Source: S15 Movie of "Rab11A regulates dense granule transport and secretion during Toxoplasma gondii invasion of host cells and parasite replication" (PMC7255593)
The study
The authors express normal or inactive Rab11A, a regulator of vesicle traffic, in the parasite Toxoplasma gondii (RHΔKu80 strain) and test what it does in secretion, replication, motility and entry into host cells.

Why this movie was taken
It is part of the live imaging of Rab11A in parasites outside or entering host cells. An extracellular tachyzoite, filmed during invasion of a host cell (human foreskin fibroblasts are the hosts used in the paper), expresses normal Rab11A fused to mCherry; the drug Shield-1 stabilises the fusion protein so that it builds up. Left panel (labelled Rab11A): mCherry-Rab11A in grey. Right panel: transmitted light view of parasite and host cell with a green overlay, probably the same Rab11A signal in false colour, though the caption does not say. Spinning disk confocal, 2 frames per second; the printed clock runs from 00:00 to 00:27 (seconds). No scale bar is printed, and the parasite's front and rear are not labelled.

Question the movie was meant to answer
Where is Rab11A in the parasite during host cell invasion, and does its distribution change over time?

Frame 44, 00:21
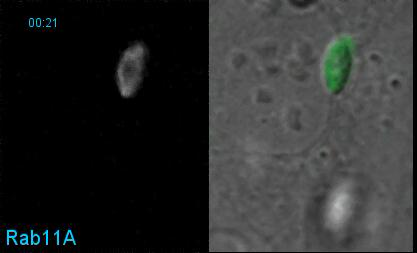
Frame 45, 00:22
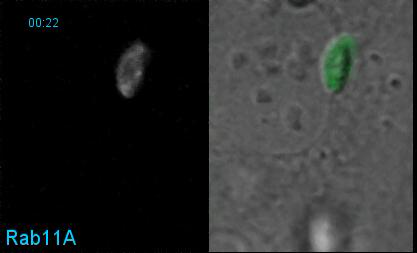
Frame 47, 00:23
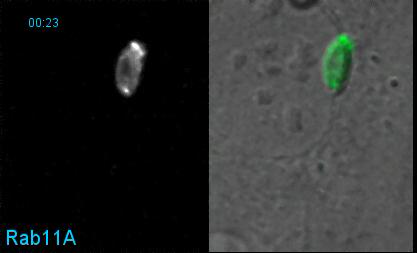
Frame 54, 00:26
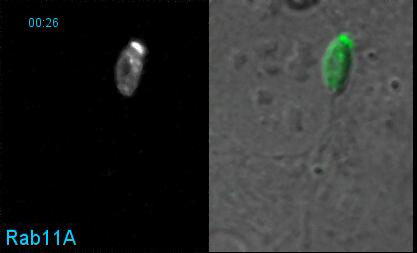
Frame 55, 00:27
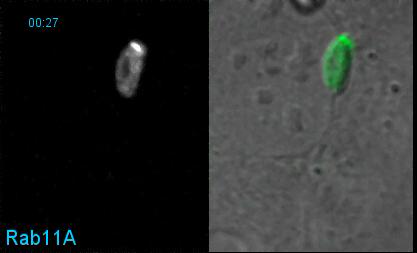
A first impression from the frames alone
Rab11A is held as a sharp oblique bar across the tip for about four seconds after movement has stopped. Seen: the broad cap of frames 21-36 is replaced at 47 by a band along one front shoulder, which by 48-55 is a short, very bright bar set off from the cytoplasm behind it. It persists while the rear spot is lost and inner foci come and go, in steady focus. Motor-driven entry seems over, so a demand for adhesin delivery during movement does not obviously explain it. Inference: it may be docked vesicles held for secretion after entry (dense granule cargo is known to be released then), a Rab11A-positive membrane plate at the apex, or a ring seen edge-on. Its flat shape and sharp rear edge suggest that a structure confines it, not just crowding of free vesicles. Display saturation may exaggerate the sharpness.

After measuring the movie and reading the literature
Rab11A stays at the parasite's front after entry
In the one Toxoplasma parasite filmed entering a host cell, the trafficking protein Rab11A still sits in a bright patch across the front end for about four seconds after forward movement has stopped, but its sharp bar shape first appears after a change of focal plane and is clipped by the display, so this movie cannot tell a new structure from the already reported front-end cluster seen differently.

What cannot be tested comes first. This is one parasite in one invasion movie, with one optical plane at a time, a clipped display, and no bleaching, apical marker or free-mCherry control. Neither the cause nor the mechanism of the bar can be settled here.

What is seen is solid. In 9 of 9 frames (47-55) a bright oblique bar lies across the apex, 13-15 px long and 6-8 px thick. The parasite has stopped; its tip moves about 2 px after frame 34. The rear spot fades after frame 49. Apical Rab11A is therefore still present for about four seconds at rest.

The step from shape to a new confining structure is not supported. Rab11A and host images change abruptly at frames 36-38 and 46-47. A focus index from the host cell shows that frames 47-55 do not return to the earlier plane but sit 25-45% of the way towards the defocused one. The dark interior and the brighter flank have swapped sides. A transverse two-cornered band existed in frame 37, before the gap, and the tip is not richer relative to cytoplasm than before, within the limit set by clipping. The known apical cluster in a new section or orientation is the simplest reading (about 65%).

Several measurements go against it. The bar is thinner than the earlier cap. A clear two-lobed profile is found in only 1 of 9 bar frames, and two clipped point spots do not reproduce the rest well. In S14 the paired foci stay resolved in 146 of 150 frames, so S14 supports lasting apical enrichment but not merging into a bar. S1, in 16 frames viewed, has no tip bar, but one parasite carries a Rab11A ring near its outer end. Bars like this one were seen in 0 of the 2 other movies. I therefore give a real flattening or ring 28%, and its secretory reading 15%.

The source paper, opened, is the nearest known work. It reports apical foci beneath the conoid, prolonged during invasion, and suggests anchoring of dense granules before release. Figs 5F, 7A and S4A show foci at the apex or across one end, and S5B an oblique bar. Fig 6B appears to stop at frame 33. Later papers place Rab11A and dense granule secretion at apical annuli. Left as new: apical enrichment that outlasts forward movement by about four seconds in one parasite. Fast unclipped z-stacks with a conoid or annuli marker would decide.

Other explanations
(a) Real post-entry reorganisation of the cap into a docked layer, plate or edge-on ring: 28%. For: thin and stable in 9 of 9 frames, lobes not separated in 8 of 9, rear spot lost in the same window. Against: onset hidden by the defocused frames, different plane, earlier band in frame 37, no rise in tip/cytoplasm ratio. A ring at the apical polar ring or conoid base is compatible but unresolved; apical annuli, about 5-8 around the periphery, fit one compact tip bar less well (inference).
(b) Pure saturation or splice artefact: 5%. Against: 9 of 9 frames, also in the right-panel green signal; host pattern remains recognisable across the gap.
(c) Crowding of free cytosolic fusion protein: 2%. Against: tip clipped at 255 over cytoplasm near 80; inactive Rab11A is diffuse in fixed parasites. Free mCherry was not tested.

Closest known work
Nearest: PMC7255593 (source, opened): same protein, site and movie, apical accumulation prolonged during invasion; left as new is only that, in one parasite, apical enrichment is still present about 4 s at rest, in a bar-like shape of unknown cause. PMC10079086 (opened, passages): Rab11A partly colocalises with Stx20/21 at apical annuli, accumulates there on SNARE depletion and falls on recovery; puncta, not the seconds after entry. PMC10857790 (opened, passages): post-invasion dense granule secretion at apical annuli, Rab11A discussed as delivery factor; no live Rab11A entry seen in the passages read. Not opened, search only: PMC10294612, PMC2912401.

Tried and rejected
Withdrawn from my first version after re-testing: that focus fully returns at 47 (index 0.24-0.45); that frames 47, 49 and 50 all show two lobes (1 of 9 meets a 15-grey-level rule); that S14 foci often join into a band (resolved in 146 of 150); that 2-3 foci occur in every S14 frame (a check used a looser rule; stricter counts are 1, 146 and 3 frames with one, two and three foci; the opposite end of the same parasite gives 0-2 at the same threshold and mostly none at 140, so the counter separates the ends); that the S14 parasite is strictly parked (centroid range about 4 px). 
Also tried: unclipped profile from the green overlay, not decisive; two isolated clipped spots as full account, rejected; size in micrometres, rejected because Fig 6B's bar would make the parasite about 3 micrometres long (by eye). Host focal-index values differ between two host areas, and host texture may itself drift (mean-image correlation 28-35 against 47-55: 0.92 left, 0.78 lower). In S1 one parasite has a lasting bright Rab11A ring near its outer end, set back from the tip: Rab11A can form rings, which is mildly against my reading; its identity is unknown.

